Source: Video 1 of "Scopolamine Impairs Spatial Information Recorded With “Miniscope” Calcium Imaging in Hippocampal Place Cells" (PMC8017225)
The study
The authors record calcium activity in hippocampal CA1 of adult male C57BL/6 mice running on a 1.6 m linear track, with a head-mounted miniature microscope (miniscope) over an implanted GRIN lens, before and after injection of saline or scopolamine, a muscarinic receptor blocker.

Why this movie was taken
It illustrates the recording and signal extraction for one selected neuron. GCaMP6f (brighter when calcium rises) is expressed from a synapsin-promoter virus in both pyramidal cells and interneurons. Top: greyscale miniscope fluorescence; the green circle presumably marks the selected neuron. Bottom: raw calcium signal (blue) and calcium event estimated by deconvolution (orange), against frame number in a 60-frame window; the vertical line at 30 is probably the current frame. Acquisition was 30 frames per second; the label reads "Speed: x3". No clock or scale bar is shown. Whether this is baseline, saline or scopolamine is not stated.

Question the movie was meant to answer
How does fluorescence at the selected neuron vary over time, and how do its raw trace and extracted events relate to the image?

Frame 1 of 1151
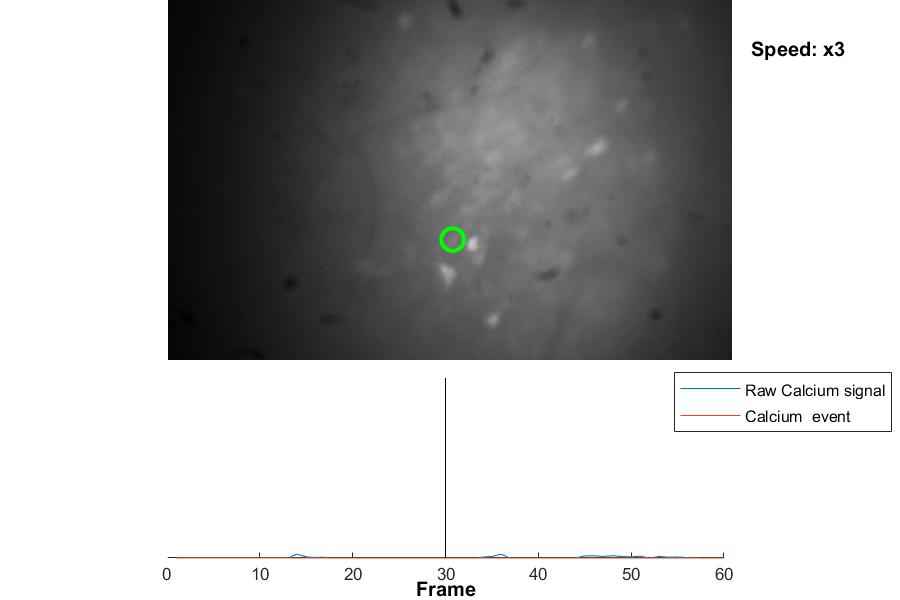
The CA1 neurons seen here report their own firing: when a cell spikes, calcium enters through voltage-gated channels, binds GCaMP6f and brightens the soma, then is pumped and buffered away over some hundreds of milliseconds. Known from other work, many CA1 pyramidal cells are place cells, silent along most of a track and bursting in one stretch, while septal acetylcholine acting on muscarinic receptors raises their excitability and shapes inhibition. Scopolamine blocks those receptors, so the study asks how CA1 coding depends on them; this clip follows one neuron to show how its activity is extracted, and its drug condition is not stated.

At this moment the selected neuron is quiet. Its soma does not stand out from the surrounding haze, its raw trace lies near zero with only tiny bumps, and deconvolution assigns no event anywhere in the window. A few other cells, including one right beside it, are bright; they may be active or simply have high resting GCaMP, which one frame cannot separate. The synapsin promoter does not tell pyramidal cells from interneurons. The diffuse glow probably comes from neuropil and out-of-focus somata, since one-photon imaging collects light from many depths, and the dark streaks and spots are probably blood vessels or cells that absorb light.

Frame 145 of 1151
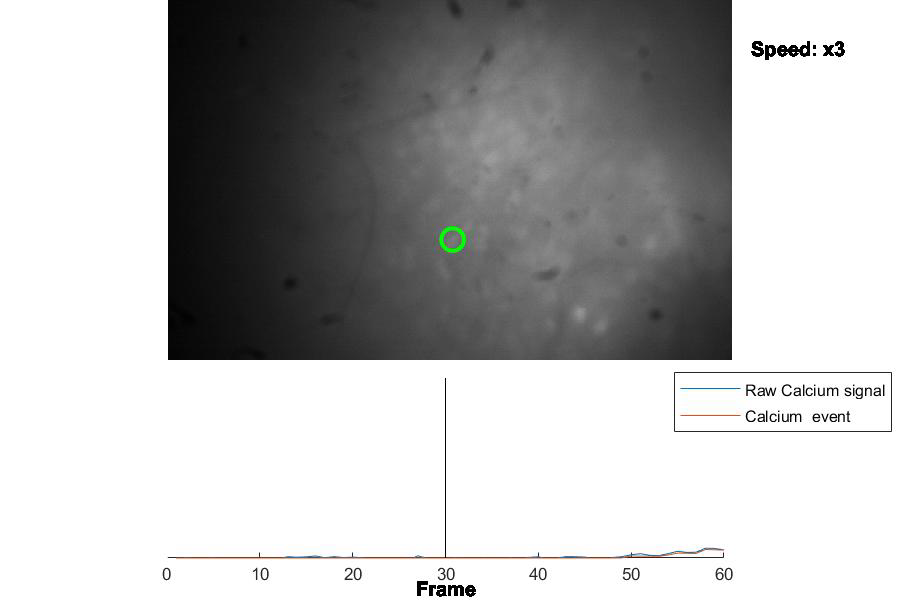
Different CA1 neurons take turns being active while the selected cell stays silent. The bright cell beside it fades first; others light up farther away, and the cell just below stays bright longer before decaying. Nearly all then fall quiet, and a new pair of somata brightens in another part of the field. These changes settle the earlier question: the initially bright cells were active, because they dimmed to background rather than holding a high resting signal. Sequential firing would fit place cells as the mouse runs, but position is not shown, so that is a guess.

Meanwhile a diffuse front of calcium activity travels along the far edge of the field. Its glow rises near the lower corner by about frame 60 and reaches points farther up the edge near frames 73, 93 and 117, covering about 12 soma diameters, while the tissue behind it dims. It probably comes from neuropil and out-of-focus cells. This orderly arrival argues against a change in light collection, which would shift the glow everywhere at once.

Trace features move toward the centre line by one trace frame per movie frame, so the right half shows upcoming data. The small rise there, matched by the extracted event, therefore lies some 20 to 30 frames ahead: the selected neuron has not yet fired detectably.

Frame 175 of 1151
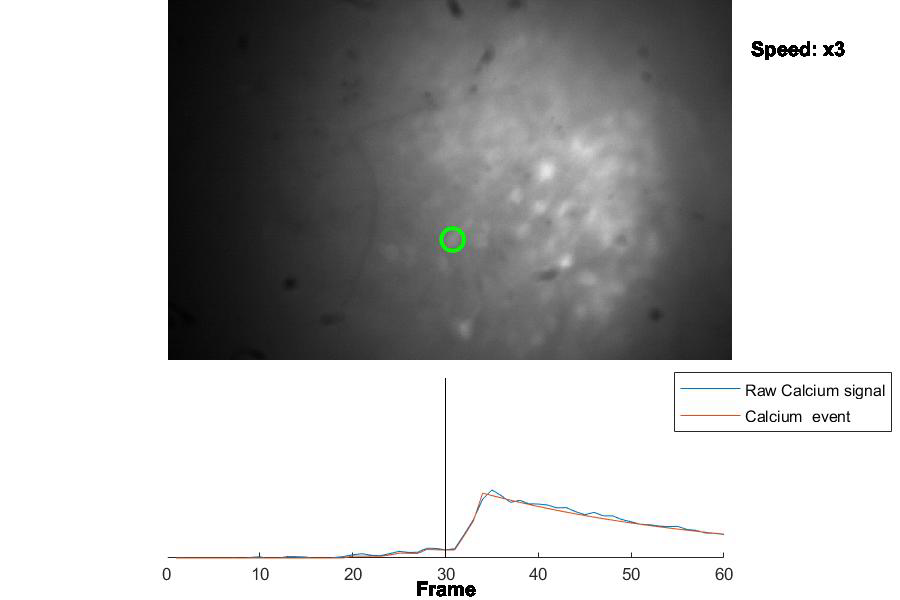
The travelling front turns inward from the far edge and recruits a patch of in-focus CA1 cells to one side of the selected neuron. The earlier pair of somata fades over the first part of the interval, then many cells brighten in overlapping fashion over some 20 frames, some standing out sharply against a rising glow that probably includes neuropil. The far edge dims as the brightest zone shifts toward these cells. That fits one front moving in better than a focus change or a single input reaching the whole patch at once.

The selected neuron is only about to join: its small rise, about a tenth of the coming peak, has reached the present, yet its soma still does not stand out. The trace ahead climbs over about four frames and halves over roughly sixteen. This asymmetry fits rapid calcium entry, probably during a burst, followed by slower clearance and unbinding from GCaMP6f. The “event” curve follows this decay, so it looks like a denoised calcium estimate rather than spike times; continued calcium signal need not mean continued firing.

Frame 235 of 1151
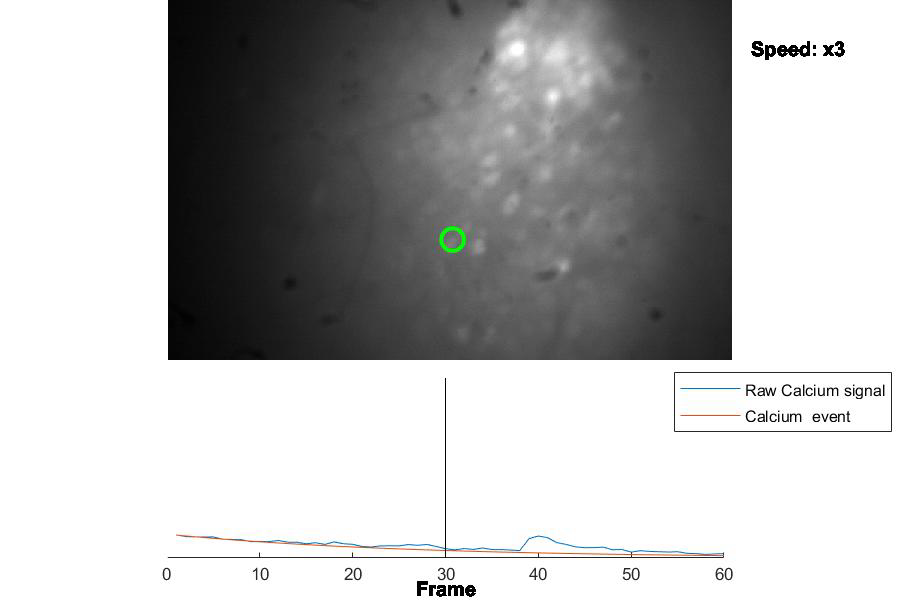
The calcium front sweeps on through this part of CA1, and the selected neuron, about a dozen soma diameters to its side, fires as it passes. Over about 40 frames the brightest zone, roughly ten somata across, moves from the middle of the active side to the top edge, then dims; somata behind it fade individually. With its earlier path along the far edge, this directional spread argues against a focus change and against a single shared input. Slow travelling calcium waves have been reported in CA1 after synapsin-driven viral GCaMP expression (PMC11265795), so this could be an aberrant wave rather than place coding; sequential recruitment by moving input is an alternative.

The selected soma brightens clearly within about five frames, to roughly a fifth above its surroundings, then decays smoothly to near baseline, consistent with clearance after one burst. A close neighbour brightens later and fades slowly.

Some ten frames ahead, the raw trace shows a small bump that deconvolution leaves out, probably leaked neuropil or neighbour light, or too weak a response to count.

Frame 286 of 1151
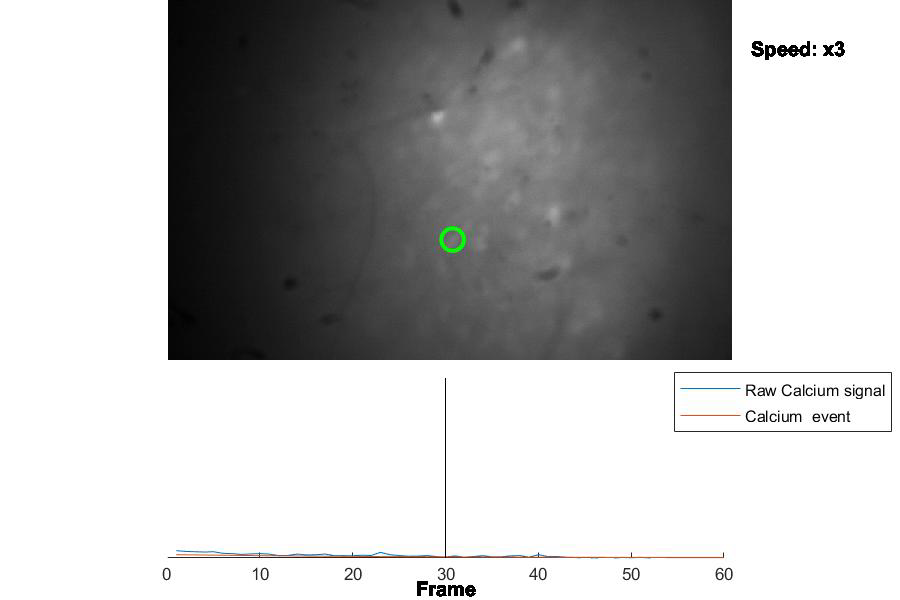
The population burst ends and CA1 returns to sparse, cell-by-cell firing. The somata lit by the travelling front dim together with the diffuse glow, fastest at the top edge over the first 15 to 20 frames, as expected if calcium entry has stopped and clearance dominates. No second front follows. One soma at the flank then brightens alone, peaks about ten frames later and starts to fade, while another on the active side brightens slightly later. Such prompt independent firing shows that the area was not silenced, which argues against spreading depolarization but leaves an aberrant calcium wave or moving synaptic input possible.

The selected neuron settles to baseline. Its small bump passes within the first ten frames while its neighbour and the surrounding glow are dimming, which weakens the earlier light-leak explanation. The fast rise and slower decay could reflect weak firing that deconvolution rejected, though brief motion or noise remains possible. The trace ahead is nearly flat.

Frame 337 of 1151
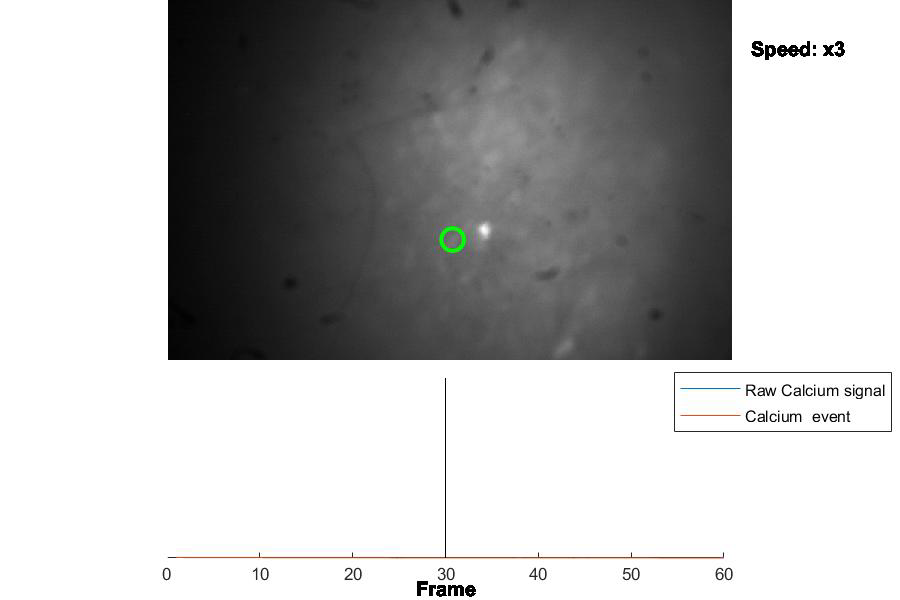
CA1 stays in sparse firing, and a different close neighbour of the selected neuron, silent during the front, now bursts strongly. Of the two somata active at the start, one loses most of its calcium signal within about 15 frames and the other more slowly. The neighbour emerges at about frame 321 and is still brighter at the end. Its climb over some 17 frames, much longer than the selected cell's four-frame rise, probably reflects repeated spikes adding calcium faster than it is cleared. A small group of cells near the lower edge brightens about ten frames earlier, but no front spreads between them and the neighbour. Place-field firing would fit, though the mouse's position is not shown.

The selected neuron is silent: its raw trace and event curve are flat, with nothing in the 30 frames ahead. Because a very bright cell so close adds nothing to it, the “raw” trace has probably already been separated from neighbours and background. This further weakens light leak as the source of the earlier bump, and shows that adjacent CA1 cells can fire independently.

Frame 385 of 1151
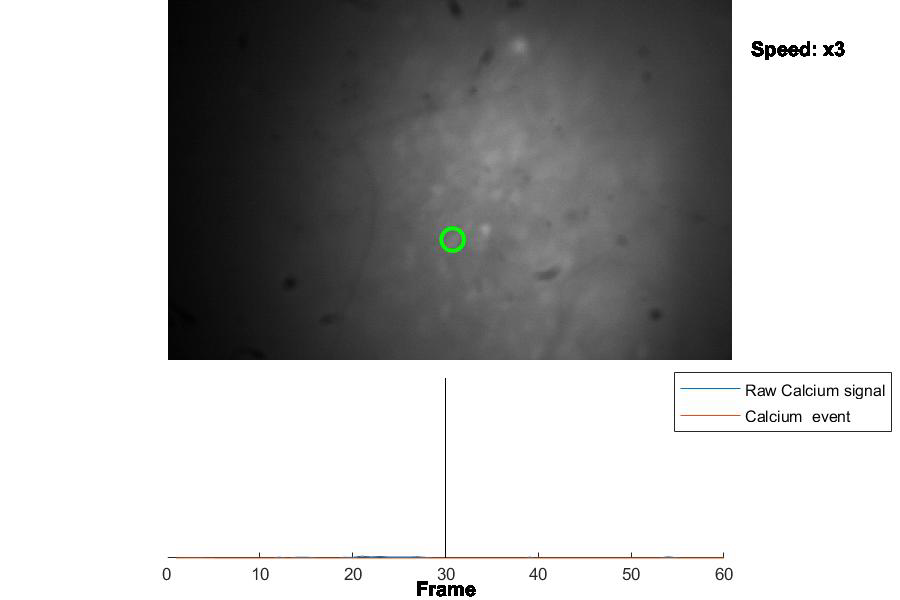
The neighbour's burst ends while a small, scattered group of CA1 cells fires briefly. The neighbour stays near its peak for about eight frames, then dims and is still faintly visible some 40 frames later. As it begins to fade, a soma just beyond it and several on the active side brighten within about eight frames of one another, then mostly fade over the next 16 to 24. Shared excitatory input could explain this near-coincidence, though chance overlap is possible; no front travels between them. The neighbour's longer tail probably reflects a larger calcium load or some continued spiking. A faint soma below the selected cell follows, and finally another near the top edge, so activity keeps moving between cells.

The selected neuron has no detectable burst. Its raw trace rises barely above zero for about seven frames, with no matching event and no visible brightening of its soma. Residual noise or imperfect background separation seems likelier than firing, because this low plateau lacks the earlier fast-rise, slow-decay shape.

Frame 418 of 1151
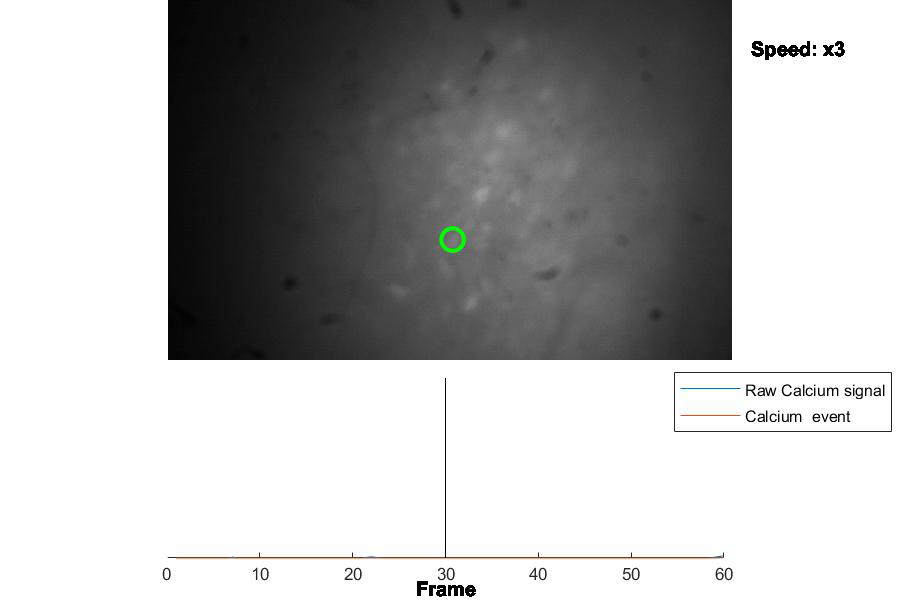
CA1 passes from a lull into a scattered, nearly synchronous burst that the selected neuron does not join. Through the first 20 or so frames, activity runs down: the neighbour's tail fades, a soma just below the selected cell brightens briefly and weakly, and the cell near the top edge dims. Then, within about six frames, somata on opposite sides of the selected neuron brighten together. The strongest, on the upper side, is already fading five frames later, while another closer in and two near the lower edge brighten further. Because distant cells start together, a single travelling front like the earlier one fits poorly; brief shared excitation, such as the synchronous CA1 population events known during pauses in running, is possible, but behaviour is not shown.

The selected soma stays dark, its trace flat except for a tiny bump without an event, so recruitment is selective. At the window's leading edge, its raw trace just begins to rise, suggesting possible activity about 30 frames ahead.

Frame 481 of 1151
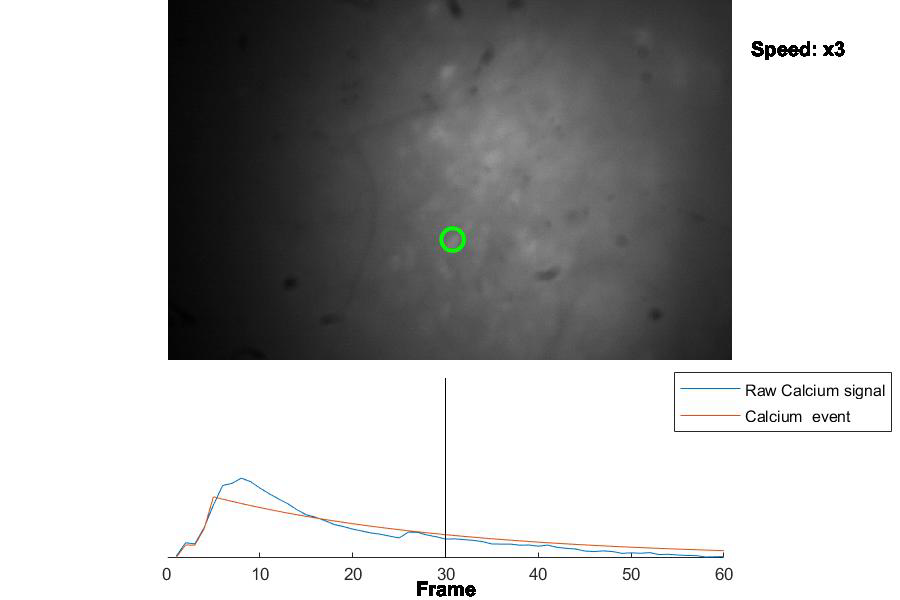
The selected neuron fires its first burst since the travelling front, now amid scattered CA1 activity. Its trace starts climbing around frame 452, pauses, then rises steeply to a peak about seven frames after onset. This stepped rise probably reflects a few spikes followed by a stronger burst. The soma clearly brightens near the peak, about a fifth above its surroundings, and a thin process leading away from it, probably a dendrite, brightens too; both are nearly lost by the end, as calcium is cleared. The rise foreseen at the leading edge was only a tiny blip just before this transient.

Deconvolution catches the onset, but its curve peaks earlier and lower, then outlasts the raw signal, which halves in about eight frames. A fixed decay model would miss later spikes and fast clearance in this way. It also omits a small late bump.

Around it, the strong upper soma reignites brightly by frame 429, then fades, while cells below and beside the selected neuron brighten in turn. A diffuse patch lights at the far upper corner from about frame 465, too late and too distant to have driven this burst. Its firing now fits ordinary sparse activity, possibly a place field, better than a wave.

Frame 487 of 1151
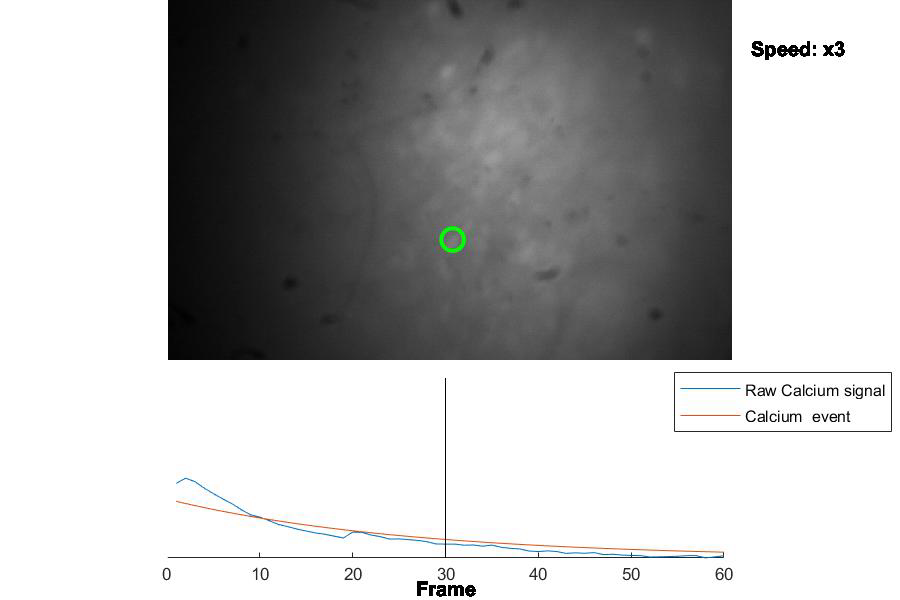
The selected neuron is still clearing calcium and does not fire again. Its raw trace slips from about a quarter to a sixth of the burst peak, its soma remains indistinct, and neither curve shows a new burst in the 30 frames ahead. The tail falls more slowly than the first half of the decay: after the small late bump, the signal takes roughly 12 to 15 frames to halve rather than eight. The slowing could reflect calcium returning gradually from buffers, or a few extra spikes at the bump. The event curve stays above the raw signal, so its lingering value again reflects the model's decay, not continued firing.

Elsewhere in CA1, no cell clearly starts a new burst. The somata lit above and beside the selected neuron hold or dim only slightly, as slow calcium clearance predicts over so few frames. The diffuse glow above them changes abruptly between neighbouring frames, too fast for calcium over so wide an area, so that change is probably in light delivery or collection.

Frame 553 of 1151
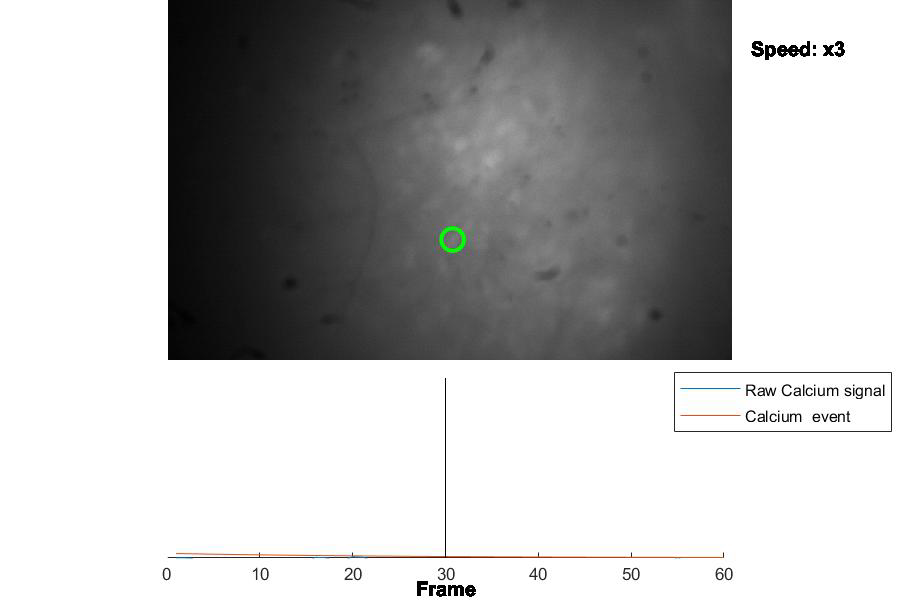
The selected neuron completes its recovery and stays silent while separate groups of other CA1 cells fire in turn. Its raw trace reaches baseline around frame 507, but the event curve lingers some 40 frames longer. That remainder is the deconvolution model's slow decay, not calcium still in the cell. Neither curve rises in the 30 frames ahead.

After one faint soma beside it brightens, an elongated soma above the selected neuron and another just below and beside it light up together by frame 509, and both are fading by frame 520. By frame 531 a different, brighter soma farther above has fired, along with cells near the top and lower edges; it dims clearly over the next 11 frames. Weaker somata near it remain visible at the end. No front links these cells, and the membership changes, so brief shared inputs recruiting different subsets are plausible; place-field firing or chance overlap could also explain this. The diffuse patch at the far upper corner persists, shifting outward along the edge and peaking near frame 547, so a second wave may be passing just outside the field without recruiting these cells.

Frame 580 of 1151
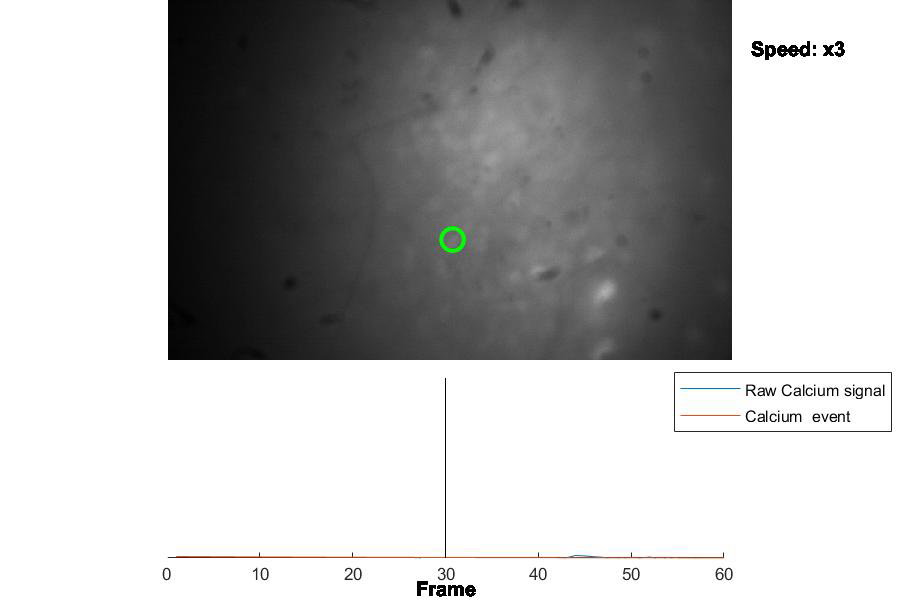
Firing in CA1 moves to a new group of cells on the side where the travelling front once ran, while the selected neuron stays silent. The somata above it lose their calcium signal. A small cluster near the top edge flares by about frame 562 and is mostly faded nine frames later. Over the same frames a soma near the lower edge starts to brighten, becomes intense by frame 567 and is still bright at frame 580. This hold, against the brief flare, probably reflects repeated spiking that replaces calcium as it is cleared. A cell below it stays active too, and by frames 575 to 580 somata beside the nearby dark, vessel-like streak join in. Neighbours recruited in turn could share input or mark the start of another wave, but there is no broad glow or clear front yet.

The selected neuron's event curve has now decayed to zero. About 14 frames ahead lies a tiny raw bump with no event, too weak to call firing.

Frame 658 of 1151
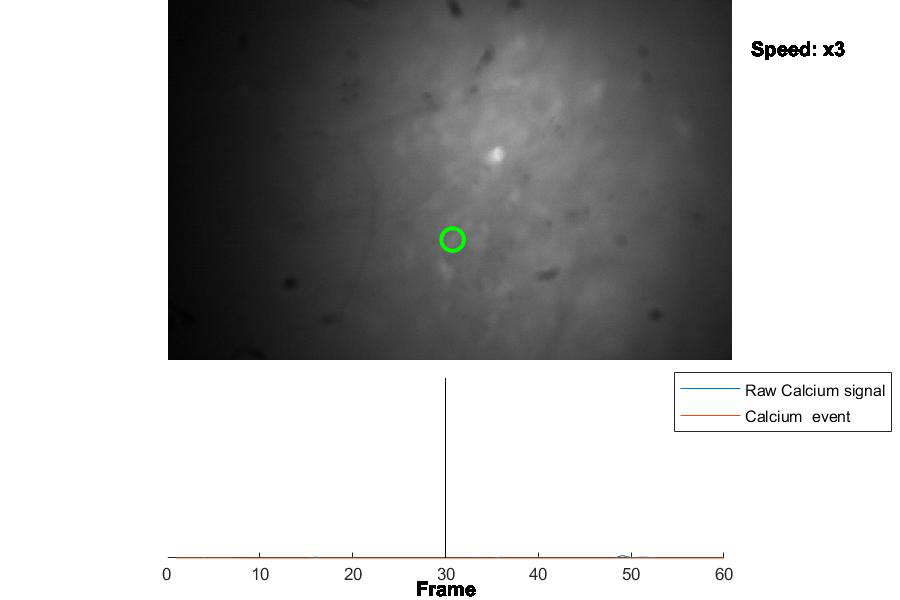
The possible second wave does not develop: CA1 returns to sparse firing, and the selected neuron stays silent. The intense soma near the lower edge dims by frame 593 and leaves a faint, diffuse remnant through about frame 632, while the cells beside the vessel-like streak fade without passing activity into a broad front. This fits local bursts ending and calcium being cleared.

Activity then appears elsewhere. A small soma above and beside the selected neuron brightens by frame 606 and is fading by 619. Another, farther above, emerges between frames 619 and 632, is strongest near 645, and remains bright but dimmer at 658. Its persistence probably reflects a burst with repeated spikes. Weaker somata brighten around it, and one below the selected neuron appears faintly by frame 645. Place-field firing could explain this turnover, but position is not shown.

The selected neuron's tiny bump passes around frame 594 without an event or visible somatic brightening, so noise remains likelier than a burst. Another equally weak one lies about 19 frames ahead.

